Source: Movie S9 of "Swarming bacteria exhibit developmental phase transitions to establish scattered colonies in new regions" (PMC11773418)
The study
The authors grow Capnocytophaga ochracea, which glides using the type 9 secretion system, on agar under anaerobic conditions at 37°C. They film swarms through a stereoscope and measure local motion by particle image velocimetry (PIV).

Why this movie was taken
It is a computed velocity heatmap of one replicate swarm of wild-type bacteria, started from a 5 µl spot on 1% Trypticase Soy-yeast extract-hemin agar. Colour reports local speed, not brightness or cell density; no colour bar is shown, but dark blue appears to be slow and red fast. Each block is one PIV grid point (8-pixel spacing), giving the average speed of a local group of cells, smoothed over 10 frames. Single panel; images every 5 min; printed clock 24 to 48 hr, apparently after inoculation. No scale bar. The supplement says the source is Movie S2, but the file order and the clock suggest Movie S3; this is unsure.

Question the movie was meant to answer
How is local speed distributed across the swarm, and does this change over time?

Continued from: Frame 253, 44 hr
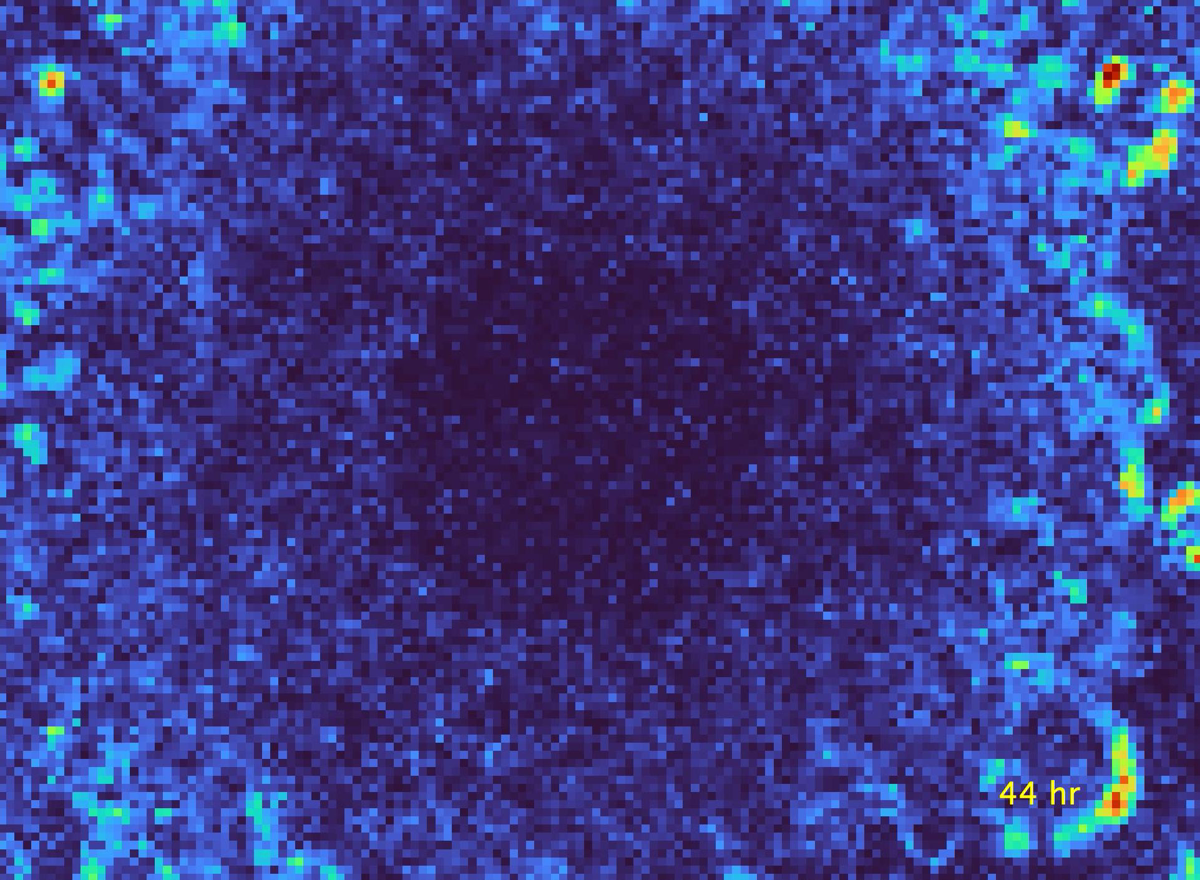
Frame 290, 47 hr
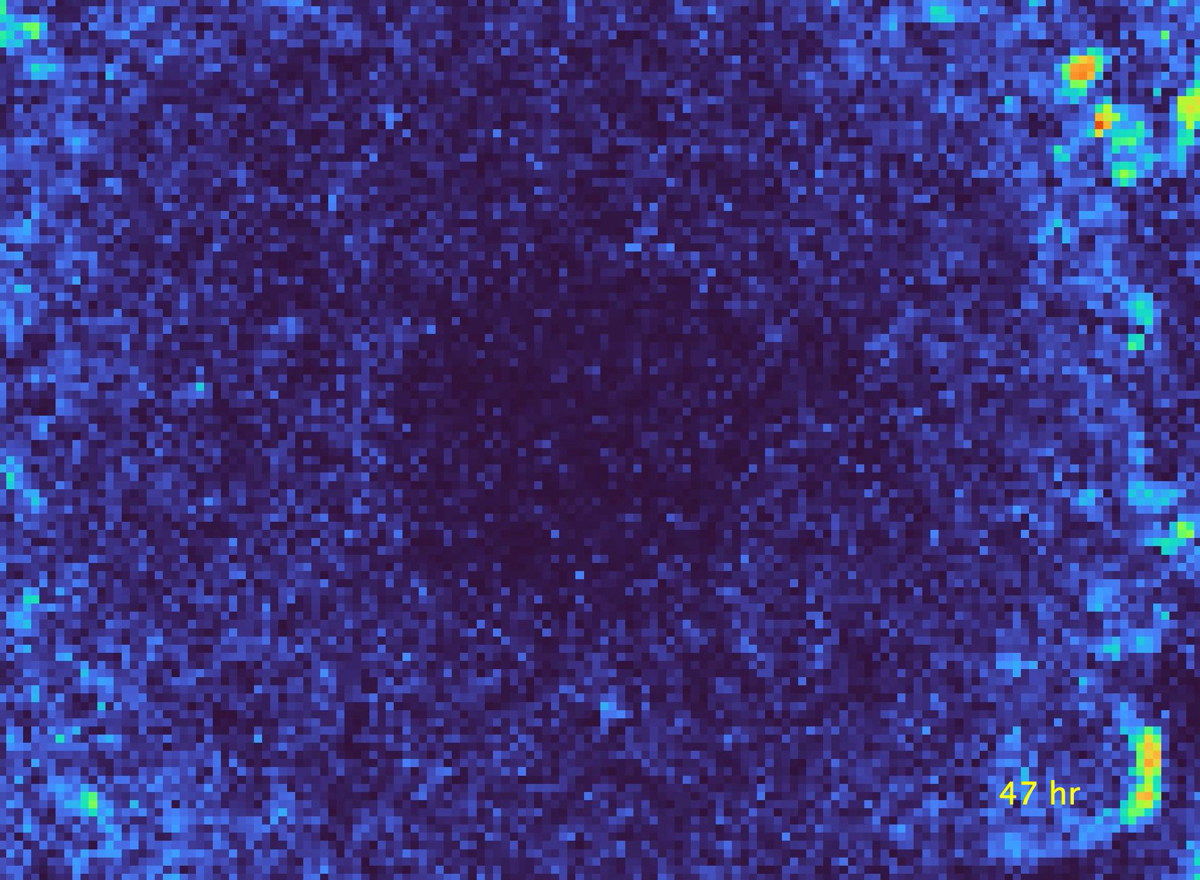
The *C. ochracea* swarm is close to rest within this view, with gliding now held at a few isolated sites on the leading flank. The second finger's outer rim still creeps outward and stays fast, while its lower limb fades. Along the main front, the bright segments have broken up and dimmed, and the diffuse motion behind them has retreated toward the margin, as expected if merged groups are settling.

The second loop beside the narrow tip has widened, its fast sides briefly joining into an open curve. One side has moved away from the colony to the edge of view, the other slightly back toward it, widening the slow ground between them. That returning side runs over ground the first loop had already crossed, so cells there can be set moving again and the agar is not simply used up. Bare agar should shrink as cells advance, so the slow ground inside probably holds settled cells.

The opposite flank has lost most remaining fast patches. Such broad slowing fits falling nutrients or moisture, but the true front may lie beyond view.

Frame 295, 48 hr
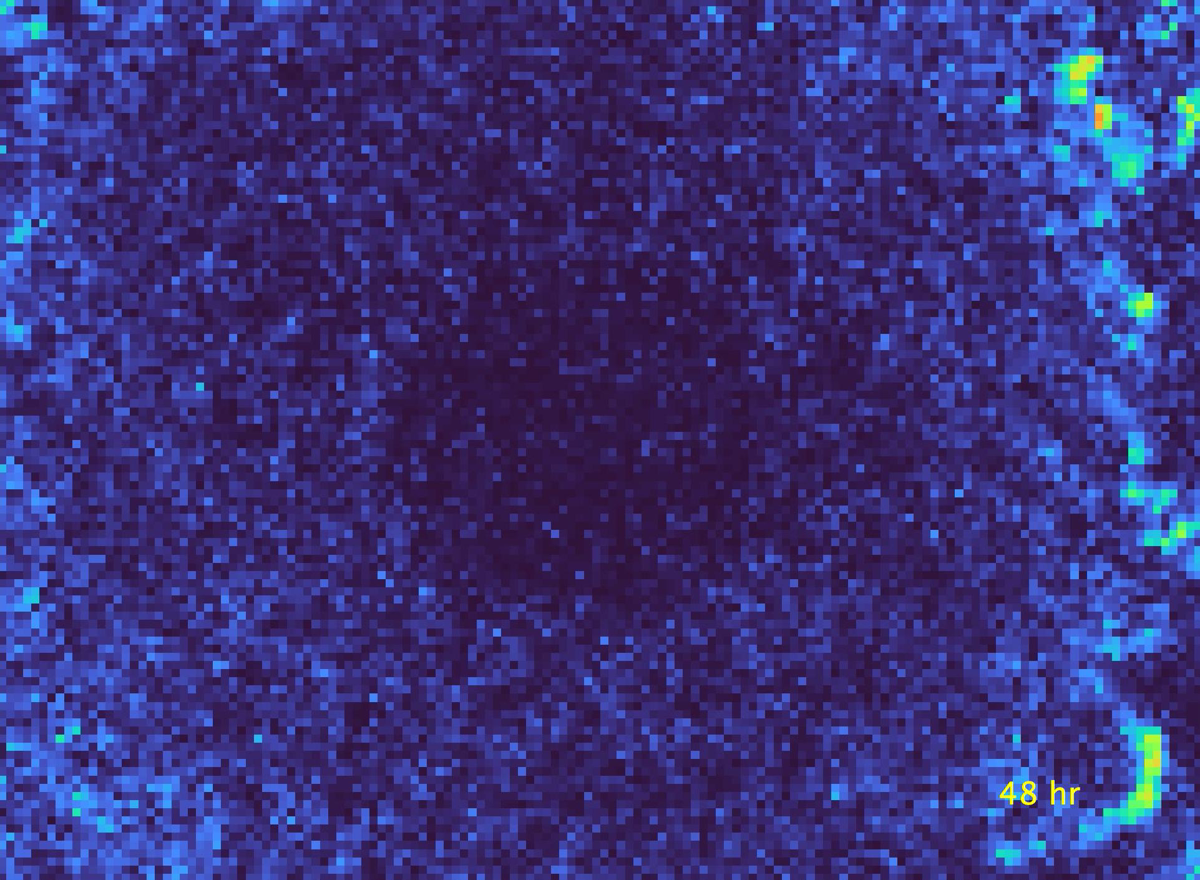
The *C. ochracea* swarm ends the recording with a quiet interior and gliding confined to small patches of its margin, as little changed over this short interval. The second finger's outer rim loses its highest speed and hardly advances, while its lower limb stays slow, flickering no more than it did over the previous hour. The fastest spots beside the narrow tip also slow, whereas two spots along the main front speed up modestly. Cells there evidently can still move, so local supply of followers, food or moisture may matter alongside any general decline. Because each map averages ten frames, these two share much of their data and small shifts deserve caution.

The opposite flank loses more of its remaining faster patches and the core stays slow. Overall, the fast fronts that surrounded the dense colony at 24 hr have moved out and dwindled to scattered finger rims, probably as cells settle behind advancing edges, though any front beyond the view remains unmeasured.

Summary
*C. ochracea* probably spreads by growth, which adds cells, and by type 9 secretion-dependent gliding, which carries them over the agar. At 24 hr, a slowly moving ring, the edge of the dense central colony, surrounded a still core, and thin fast fronts were already advancing beyond it. By 26–29 hr these fronts had moved outward around much of the colony as fingers. From 32 to 38 hr the active zone moved outward, while ground behind it slowed and the ring faded after creeping out by about a fifth of its radius. By 41–44 hr fast motion had narrowed to curved rims, some of them sides of widening loops. By 48 hr only a few patches stayed fast, mostly on the leading flank, and even these had slowed. Cells probably settle behind moving edges as crowding rises and food or moisture falls, but the map shows none of these causes directly.

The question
Local speed is uneven and changes over time. The core stays slow throughout, and the fastest groups lie well outside it in separate patches and arcs rather than a uniform front. The 24 and 29 hr frames show fronts moving from the colony's surroundings to fingers farther out; 38 and 44 hr show the quiet interior expanding and the active zone thinning; 48 hr shows widespread slowing. The quiet is real: in the matching time-lapse (Movie S3) the core is textured yet nearly unchanging, and bright clumps behind the fronts stay in place. The movie answers clearly for the pattern within this view, but only partly for the whole swarm. Much of the front leaves the view, one replicate is shown and speeds lack a scale. With images 5 min apart, the map probably reports how fast visible edges shift rather than how fast single cells glide.

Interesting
First, late fast spots came in pairs on opposite sides of widening loops, and a second loop opened from the first one's rim. *C. gingivalis* also spreads by new circles arising at the edge of older ones (PMC10434198), so rotating groups may seed the advance here. I am fairly confident of the loops but not of rotation, which this map cannot show. Imaging every few seconds with sparse fluorescent cells would test it.

Second, the early ring slowed and stopped while fronts beyond it sped up. The dense colony may run out of room or food, or its motile cells may leave for the fingers. I am fairly confident that the ring is the colony's edge, but unsure why it stops. Spotting different drop sizes and mapping cell density alongside speed would help.

Third, slowing reached opposite flanks at different times, with fast rims lasting longest on one side. Local moisture, food or cell supply may set how long gliding lasts. The asymmetry is clear in view, but an off-centre field could exaggerate it. Wider-field replicates, rotated plates, and adding nutrients or moisture locally to slowed flanks would separate these causes.

